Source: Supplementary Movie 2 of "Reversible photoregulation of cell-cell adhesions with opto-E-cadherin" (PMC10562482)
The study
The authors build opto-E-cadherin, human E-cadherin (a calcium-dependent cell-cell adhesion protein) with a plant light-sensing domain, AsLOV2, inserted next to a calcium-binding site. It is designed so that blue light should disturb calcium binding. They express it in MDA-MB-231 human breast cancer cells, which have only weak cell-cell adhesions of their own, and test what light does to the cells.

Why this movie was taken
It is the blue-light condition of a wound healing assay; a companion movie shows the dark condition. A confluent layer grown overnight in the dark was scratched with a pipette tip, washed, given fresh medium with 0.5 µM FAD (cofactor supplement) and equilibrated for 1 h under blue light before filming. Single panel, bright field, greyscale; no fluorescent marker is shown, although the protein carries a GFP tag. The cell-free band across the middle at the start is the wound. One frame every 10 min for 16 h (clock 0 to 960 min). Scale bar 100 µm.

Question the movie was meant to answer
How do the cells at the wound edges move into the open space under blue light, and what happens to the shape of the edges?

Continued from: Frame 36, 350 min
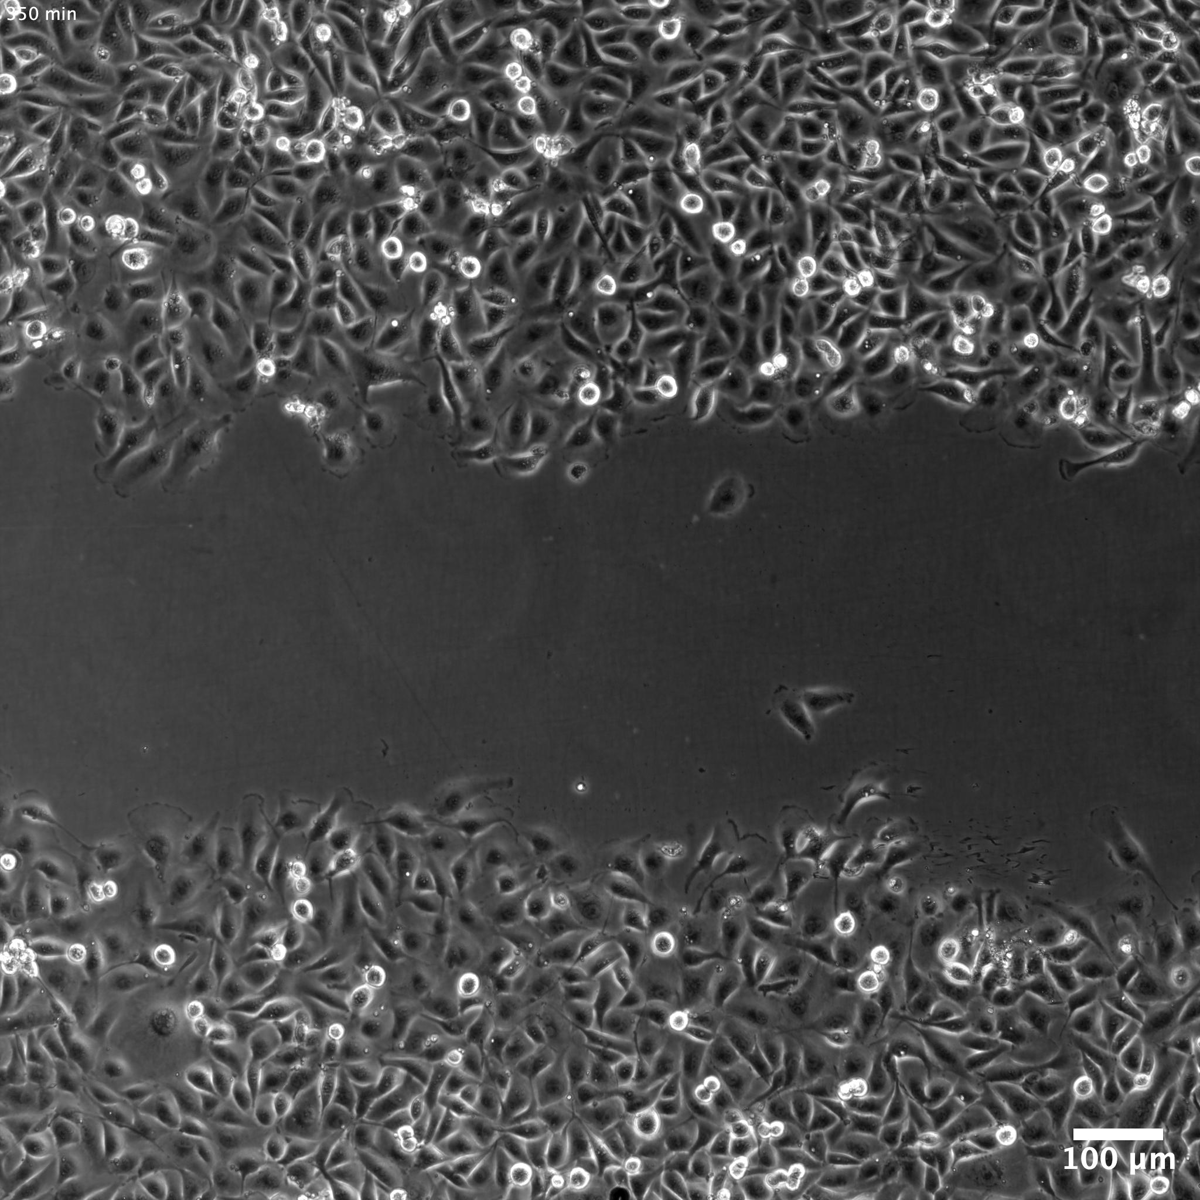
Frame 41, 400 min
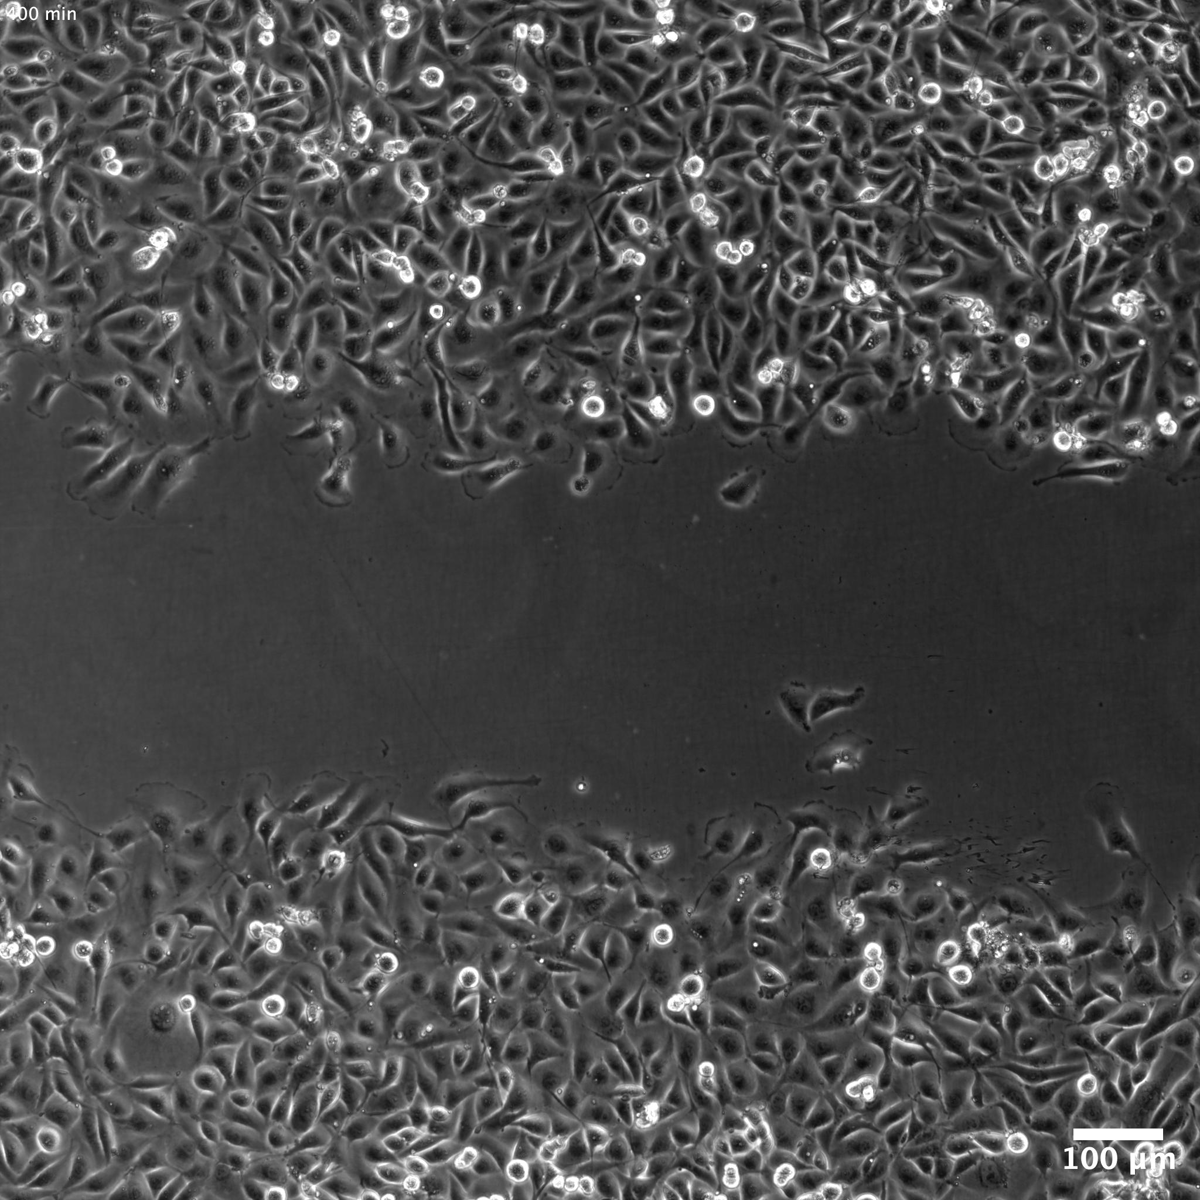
The earlier escapee now breaks free again, so its return to the lower margin was passing contact, not lasting reattachment. It carries a broad, arched lamellipodium forward about 50 µm and finishes clear of the sheet, near the gap pair, with no neighbour drawn after it. This repeated release fits weak E-cadherin coupling under blue light, although these cells also adhere poorly without the construct.

The upper-left lobe gains roughly 25 to 30 µm as its cells splay further, each with its own lamellipodium and thinner contact with the sheet behind. Their shared direction may therefore owe more to free space and crowding than to firm junctions. The lower-right leader gains about 25 µm but still trails its long tail, so its rear has not let go.

Polarity remains inconsistent: the upper-right leader loses its broad fan and narrows along the edge, and the lower bulge's tip cell also stretches sideways. The lone gap cell repeatedly reshapes with little net travel.

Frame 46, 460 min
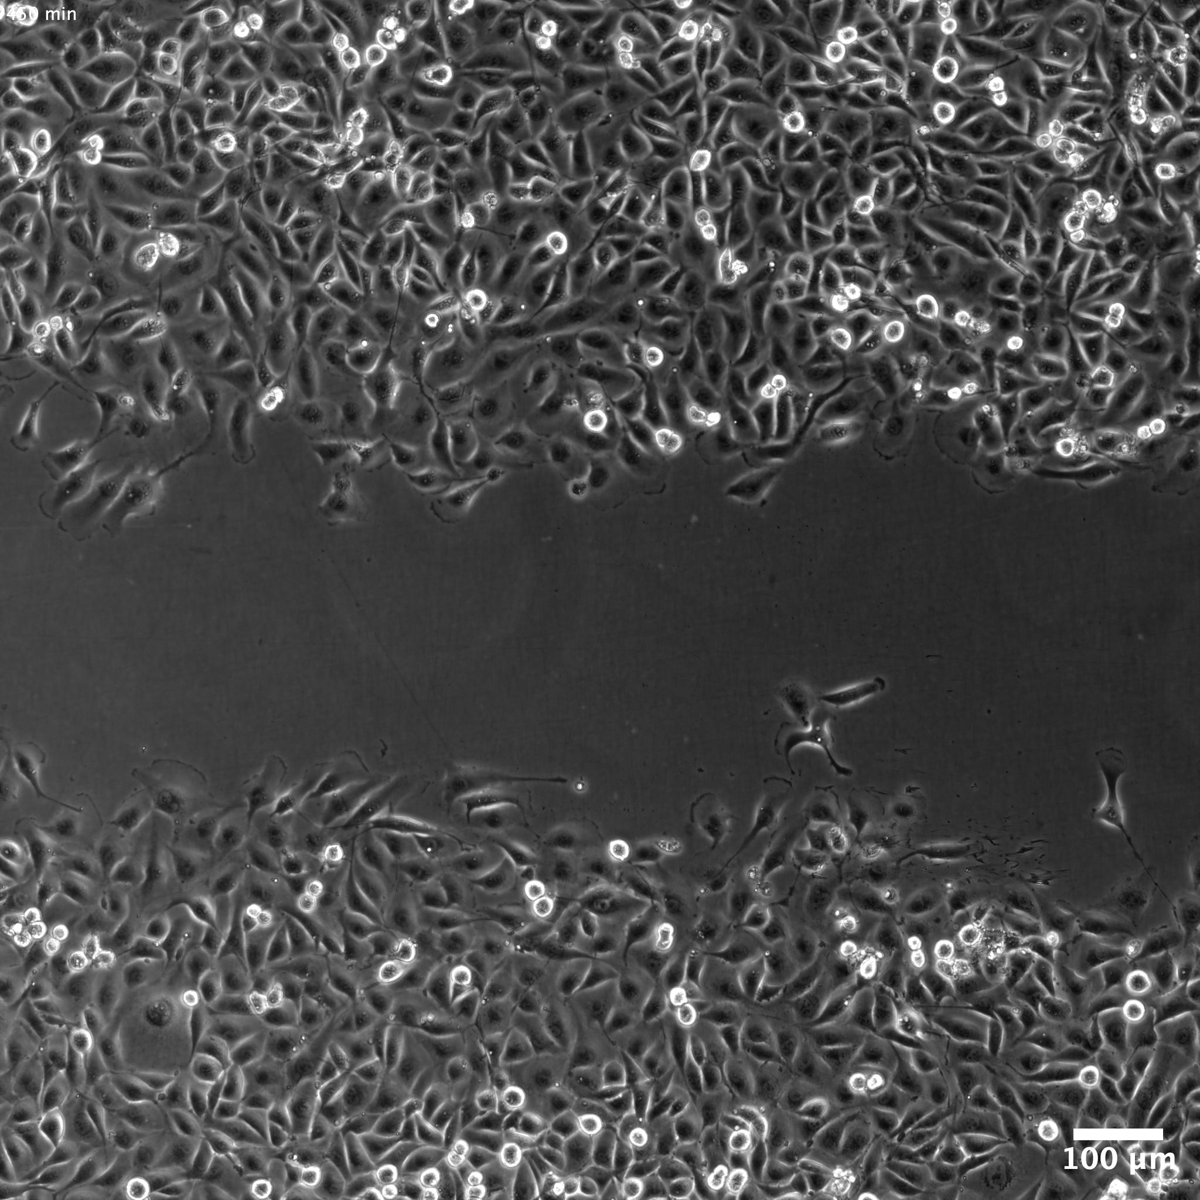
Contact with other cells now interrupts the earlier escapee's run. As it reaches the gap pair, it loses its broad lamellipodium, draws into a star shape with several arms, and ends touching one of the pair. This probably reflects contact inhibition of locomotion, though a turn by chance is possible. The pair's other cell straightens and slides about 20 µm away, opening a small space, so their long-lived contact did not hold firmly.

The lower-right leader's front gains about 35 µm, but its body narrows to a waist as the tail stretches and still reaches the sheet. Protrusion outpaces rear release, so weak coupling has not freed it. The lower bulge's tip cell also extends its thin process by about 40 µm, along the wound.

The upper-left lobe creeps only about 15 to 20 µm, with bare patches behind and a thin trailing link, more a loose group than a tethered finger. At the upper margin, a sheet cell elongates sideways toward the lone survivor, which stretches to meet it; the front is catching up.

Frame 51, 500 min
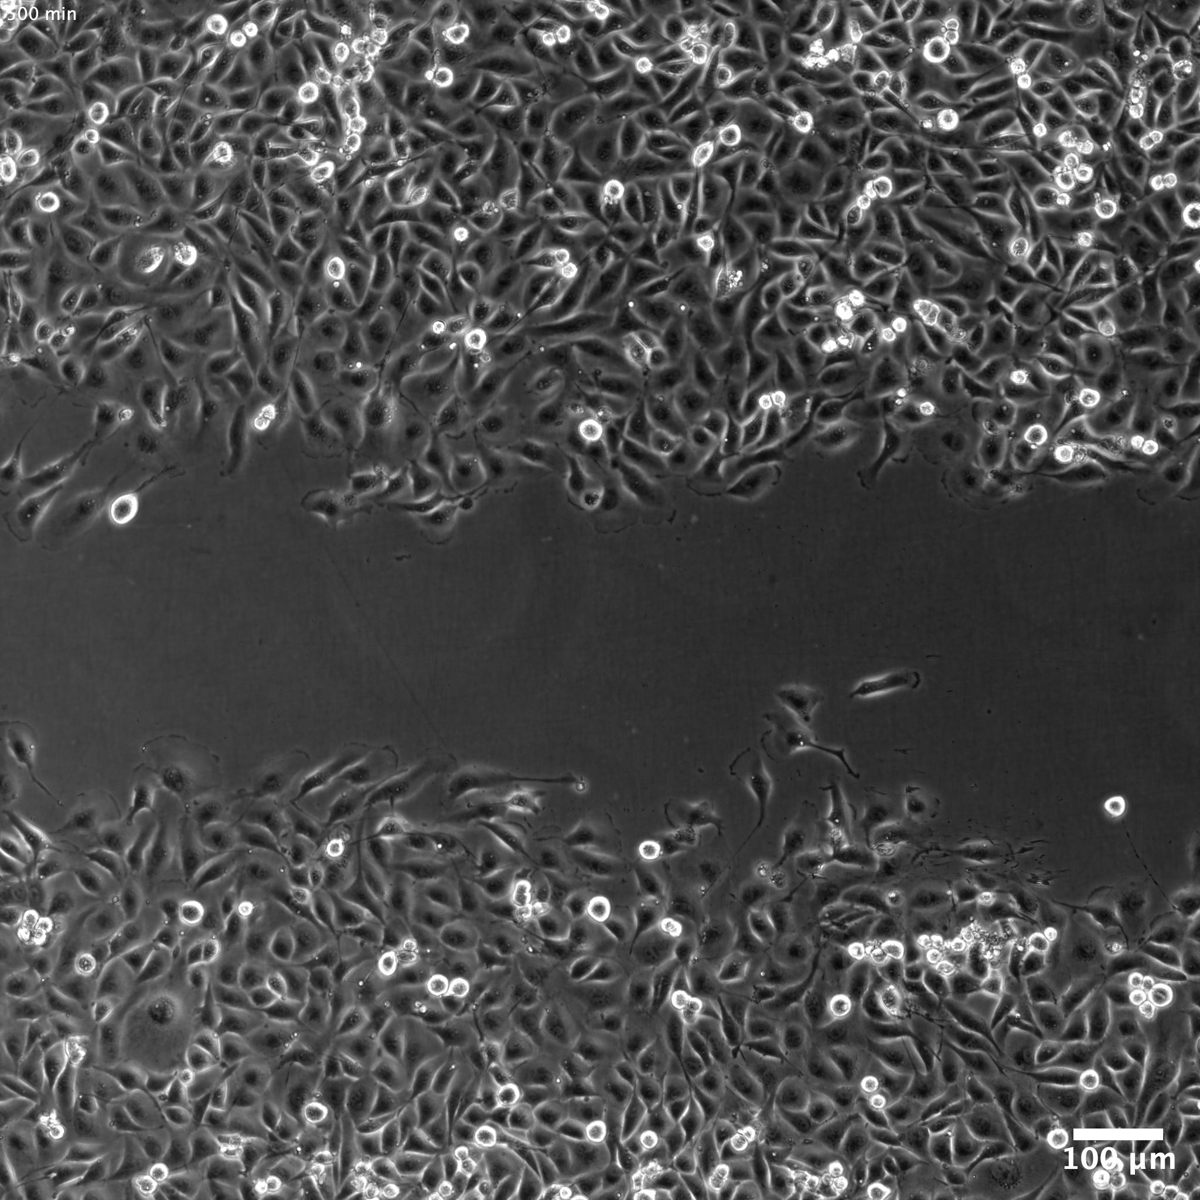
Two advanced cells stop crawling and round up, probably to enter mitosis, when cells normally dismantle most of their adhesions. The lower-right leader balls up within about 20 minutes and stays bright and round, while a thin fibre, probably its former tail left as a retraction fibre, still runs to the sheet. One cell in the upper-left lobe rounds more recently. Detachment or death could look similar; a later split into two daughters would settle it.

Other cells keep moving individually. Near the lower bright cluster, a new leader advances about 30 µm toward the gap cells with a long, thin tail, and on the upper margin one cell narrows and reaches out without its neighbours. The cell that left the gap pair slides farther off, while the escapee stays against the other one, so contacts there are easily exchanged. By contrast, the lone survivor at the upper edge now lies against the sheet as the front reaches it; contact alone does not show adhesion.

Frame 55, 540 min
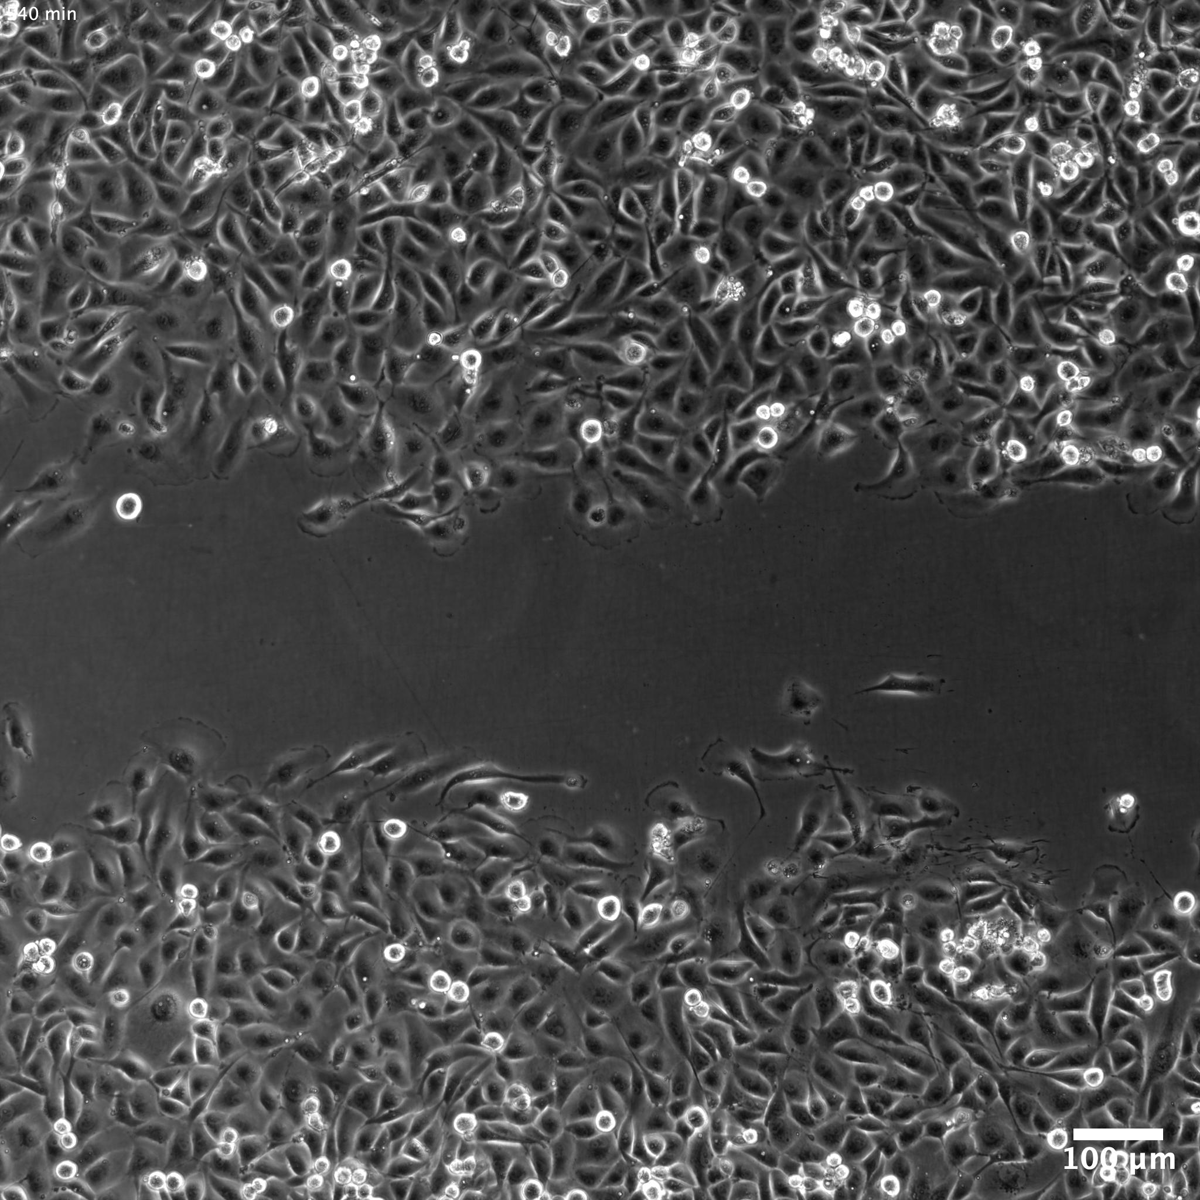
Edge cells of the lower sheet now stretch out singly, while the continuous margins advance only about 10 to 20 µm. The recent leader beside the gap cells moves roughly 40 µm outward and obliquely with a fan in front. The thick part of its tail shortens until it ends on bare substrate, and only a very fine fibre still runs from there to the sheet, so its body is nearly free. At the far left of the lower margin, another tailed cell also ends with bare substrate behind it. Neither draws a neighbour out, adding to the evidence for weak coupling.

The earlier escapee again exchanges contacts: it falls back about 25 µm from its gap partner, which pulls into a small, isolated shape, and touches cells protruding from the lower sheet.

The rounded lower-right cell begins to flatten, with bright rounded material beside the spreading part. One daughter spreading before the other would fit, but no clear division is visible. The rounded cell in the upper-left lobe stays undivided, and another rounds at the lower bulge. Such rounding temporarily removes cells from crawling.

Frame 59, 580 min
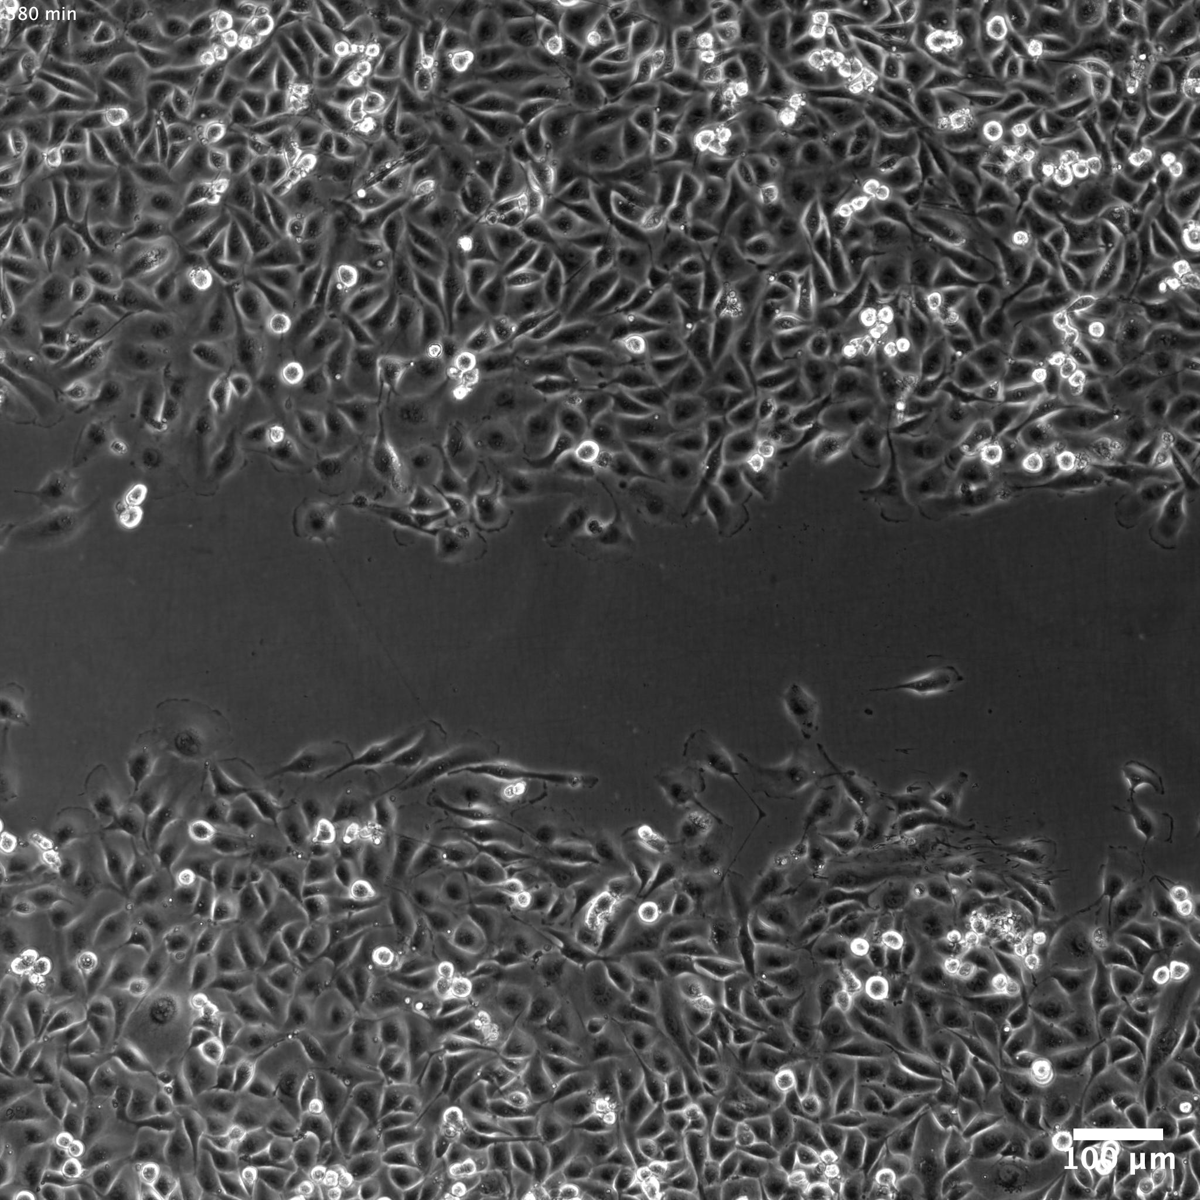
Two advanced cells that had stopped crawling now resolve into pairs, so their rounding was very probably mitosis rather than death. The lower-right leader's bright body flattens into two small cells with separate crescent-shaped lamellipodia and centres about 50 µm apart; they probably rebuilt substrate adhesions and polarised away from each other. The rounded upper-left cell stays single for most of the interval, then becomes two bright bodies at the end, still unspread.

Crawling continues cell by cell. One upper-margin cell pushes its fan roughly 25 µm ahead on an increasingly thin neck, without drawing out its neighbours, which again fits weak coupling. The free gap cell polarises, with fan in front and tail behind, and shifts its body about 30 µm along the wound. Its former partner elongates toward the lower sheet, and the two appear to touch.

The recent leader's long tail remains held at its tip just ahead of the sheet while cells advance beside it, so slow release of its rear probably limits how far it can go.

